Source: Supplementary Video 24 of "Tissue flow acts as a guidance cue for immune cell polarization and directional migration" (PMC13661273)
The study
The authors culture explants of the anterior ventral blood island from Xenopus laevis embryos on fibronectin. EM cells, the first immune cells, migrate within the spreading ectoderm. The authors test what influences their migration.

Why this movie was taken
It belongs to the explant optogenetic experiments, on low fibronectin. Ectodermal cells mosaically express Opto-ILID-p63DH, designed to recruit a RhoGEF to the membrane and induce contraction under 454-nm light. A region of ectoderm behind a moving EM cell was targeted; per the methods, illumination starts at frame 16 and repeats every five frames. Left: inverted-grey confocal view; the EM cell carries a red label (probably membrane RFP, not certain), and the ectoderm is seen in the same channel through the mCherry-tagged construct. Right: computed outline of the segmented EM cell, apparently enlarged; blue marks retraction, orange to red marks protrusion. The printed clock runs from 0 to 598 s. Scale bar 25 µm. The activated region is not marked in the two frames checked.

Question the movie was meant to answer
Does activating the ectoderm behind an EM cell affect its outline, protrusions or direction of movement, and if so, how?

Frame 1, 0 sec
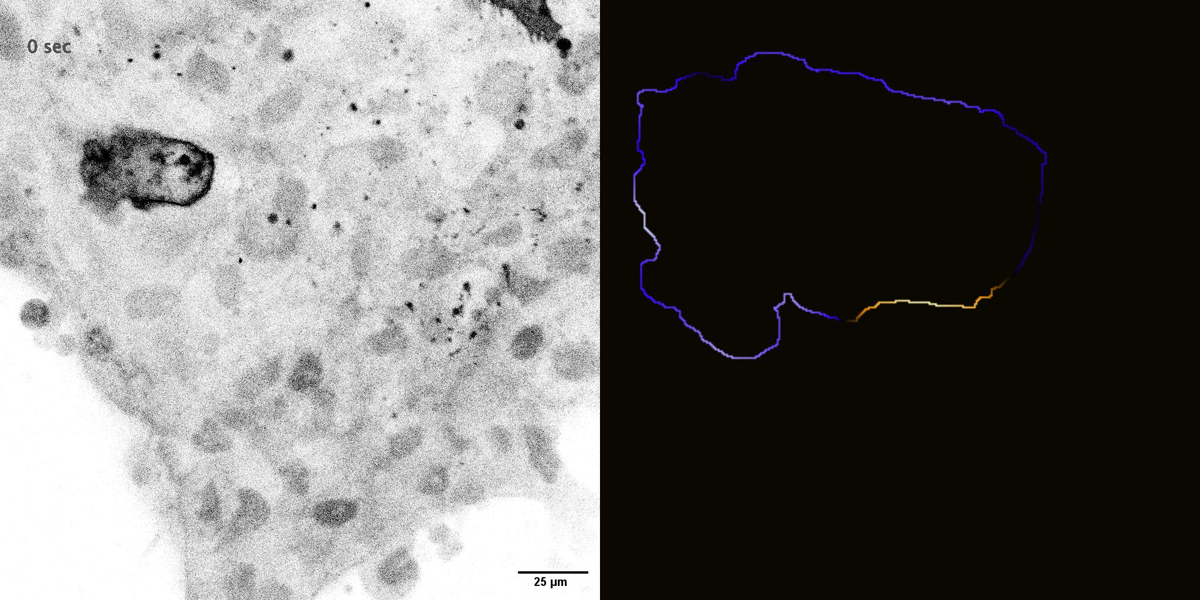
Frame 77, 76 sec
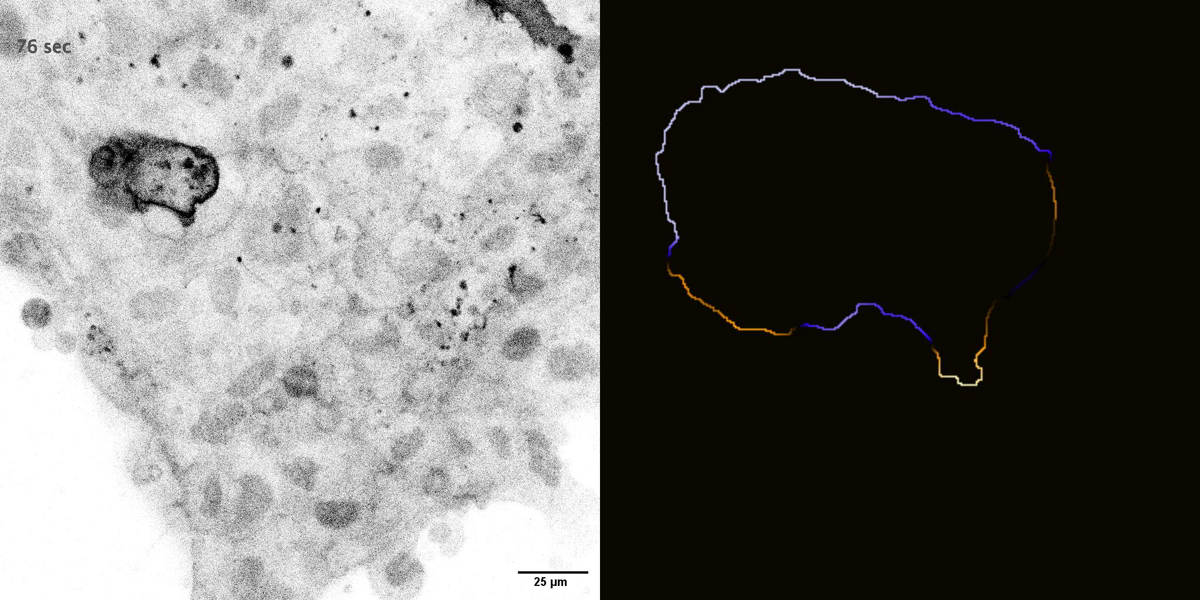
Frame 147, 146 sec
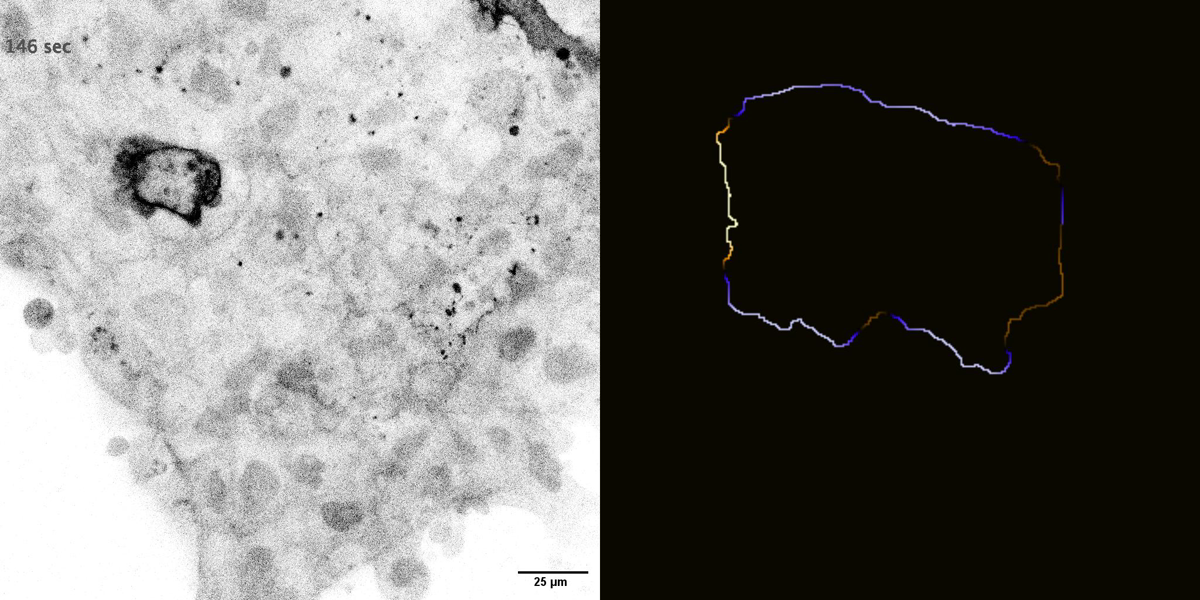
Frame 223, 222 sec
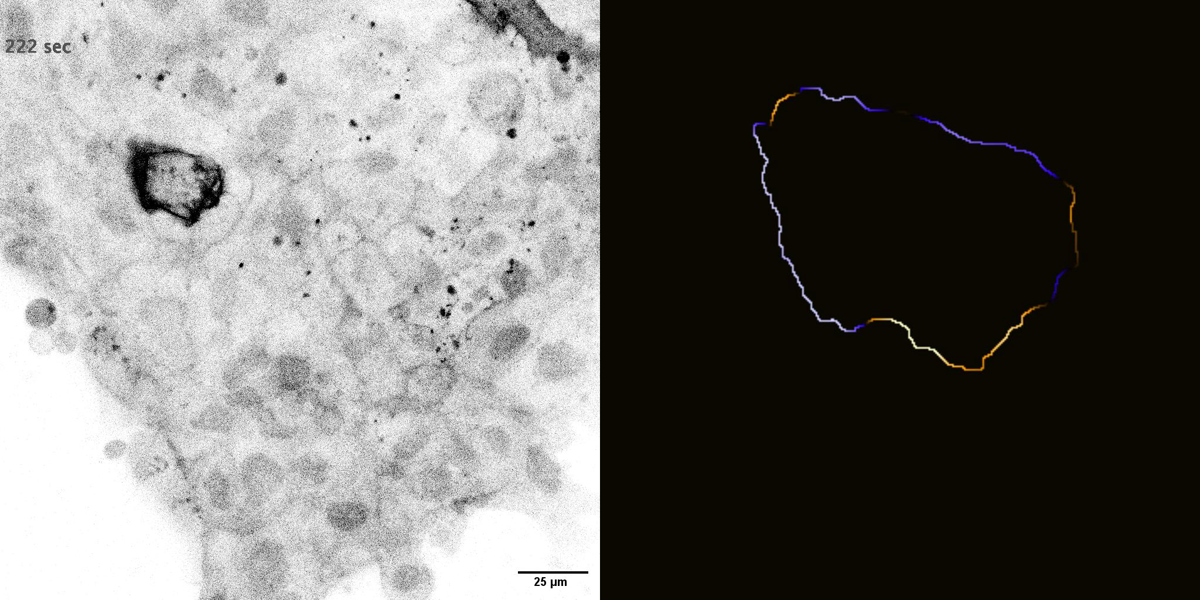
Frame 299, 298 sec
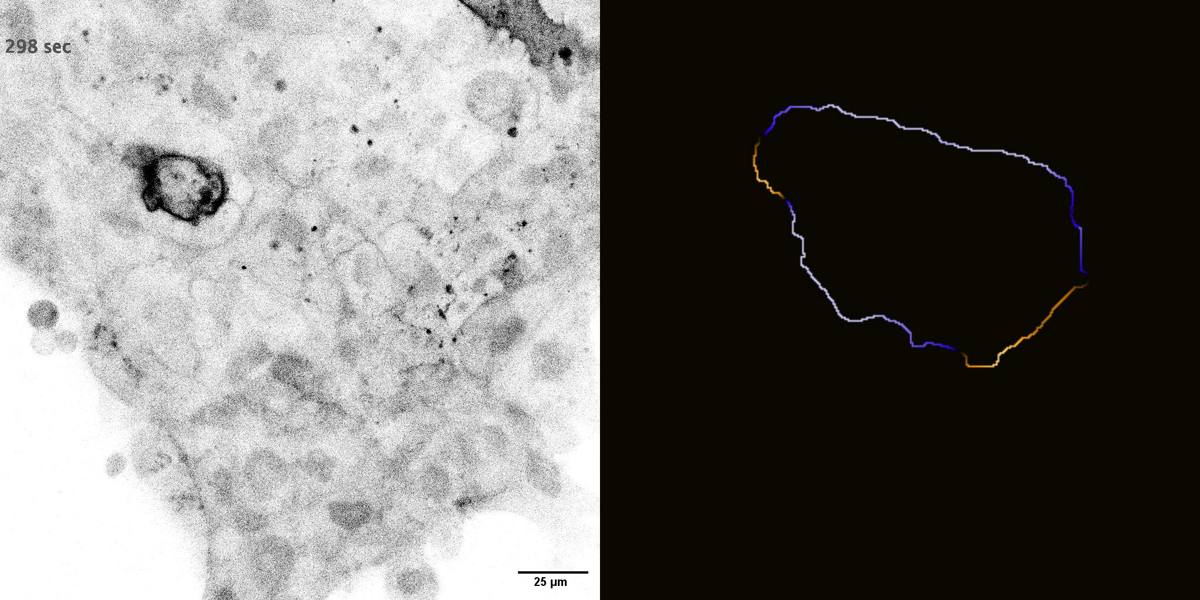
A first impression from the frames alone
Internal dense bodies shift from the future front to the future rear, apparently before the stable lobe. Seen: the darkest bodies cluster at the smooth end in the first frames, lie toward the smooth end and lower margin around frames 325-411, become more central by about 428-462, and are concentrated toward the opposite, tail-side margin by 513-599. The redistribution seems to start before the lobe appears near frame 476. Knowledge: organelle position is often tied to front-rear polarity. Inference: the cell may reorganise its interior, or its contents may rotate as it rounds up, before it commits to a front. That would mark true repolarisation and not just edge change. Individual bodies cannot be followed in the sampled frames, and the focal plane may change as the cell rounds.

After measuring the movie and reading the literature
Dark bodies swap sides, perhaps by focus shift
In one frog immune cell the dark bodies seen inside change from one side to the other, but none can be followed across: one group fades while another darkens inward from the opposite edge, and a focus change cannot be told apart from real movement.

The decisive test, a z-stack, cannot be run on this single-plane movie. What follows concerns one swap in one cell.

The question is whether dark bodies in an embryonic myeloid cell move from the future front to the future rear before a new lobe forms.

The change of side is plain. The cell first has a broad, blurred protrusion on the left and dense bodies at its smooth right end; by the last 100 s it is a compact oval with bodies along the lower-left flank and a lobe at the lower right. The darkness centroid crosses the middle once, at frames 436-445.

The order is not plain. Depending on the zone and baseline used, the lobe starts anywhere from frame 412 to 465, so "before the lobe" is unsupported.

Nor do the same bodies cross. For about 390 s right-hand material drifts slowly downward while a round body holds still in the cell frame. Then the right-hand group fades and a left group darkens. None of four bodies marked early could be linked to the left group. The left fills first (half-times 442-445) and the lower left later (460-465), with darkness spreading inward from the edge of the collapsed old front. Two other bodies hold position, one with a linking gap; the left ones move about 2 um inward.

A change of optical section is the leading reading, at about 40%. Ectodermal puncta vanish fastest just before the swap in four of six tiles, outlines come into view, and the cell section halves. Much speaks against certainty: the two tiles directly above and below the cell lose puncta at other times; focus loss precedes the swap by 30-50 s; the left cluster darkens after focus settles; and the earlier movie, apparently of this cell, loses puncta even more strongly while two tracked bodies never swap. Inward movement of material from the collapsing old front is nearly as likely, at about 30%. Transfer from the future front is about 12%.

The swap recurs in neither of two other movies opened, and no matched unlit control was tested. The text describes only the outline reversal; the figure itself could not be opened. The Methods state no z-interval for explant optogenetics, and the authors note that these cells move up and down. Rear endo-lysosomes in migrating T cells are known. What would be new is the timing in a flow-driven reversal, and that is not established here.

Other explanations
1. Inward movement of material from the collapsed old front on the left, about 30%. For: a dark mass sits at the left edge (r 1.0-1.3) from about frame 150 to 400, then thins as darkness spreads inward from that edge over 400-480; the left fills before the lower left; L1 and L3 move inward. Against: a tilting section would give the same pattern; no body was followed out of the mass.
2. True in-plane transfer of the right-hand bodies before commitment to a front, about 12%. For: slow drift to the lower right, some material at 97 deg by 350-380, R1 gap. Against: 0 of 4 bodies linked across; 112-142 deg fills after 157-172 deg; lobe onset may be as early as 412.
3. Rolling or rotation of contents as the cell rounds, about 10% beyond the tilt included above. In-plane rotation at the swap is disfavoured because L2 and R1 hold position; the slow phase could be partial rotation, but body A does not rotate.
4. Rearward displacement as a consequence of the new front, about 7%. For: the cluster darkens as the lobe grows. Against/unclear: order undetermined.
5. Noise, repeated frames, bleaching: about 1%.

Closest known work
Nearest opened: PMC13503823 (passages): endo-lysosomes relocate to the uropod of migrating T cells. Same: vesicular bodies at the rear of a migrating leukocyte. Differs: identified organelles, chemokine, no reversal by tissue flow. Left as new would be only the timing during a flow-induced reversal, which this movie does not establish.
PMC4197085 (opened, passages): MTOC angle around the nucleus repositions constantly in medaka myeloid cells in vivo. Same: an internal landmark in an embryonic myeloid cell. Differs: MTOC, wound response.
PMC8595366 (opened, passages): optogenetic reversal of HL60 cells is multi-step, the stimulated rear gaining front character first. Same: order of events in reversal. Differs: Cdc42 readout, no organelles.
PMC9179490 (abstract; a check returned only references): centrosome usually behind the nucleus in Dictyostelium.

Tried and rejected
My first reading, that the left bodies sharpen in place and precede the lobe by 15-24 s, was withdrawn: an edge-free and radial re-measurement shows darkness spreading inward from the left edge, and lobe onset ranges from 412 to 465 with baseline. Automatic segmentation included the blurred protrusion and biased the centroid. Tile registration failed on a software argument. Template matching between Videos 23 and 24 gave inconsistent offsets (0.75-0.79), so the gap between them is unknown. L1 contrast before 440 is contaminated by the cell edge.

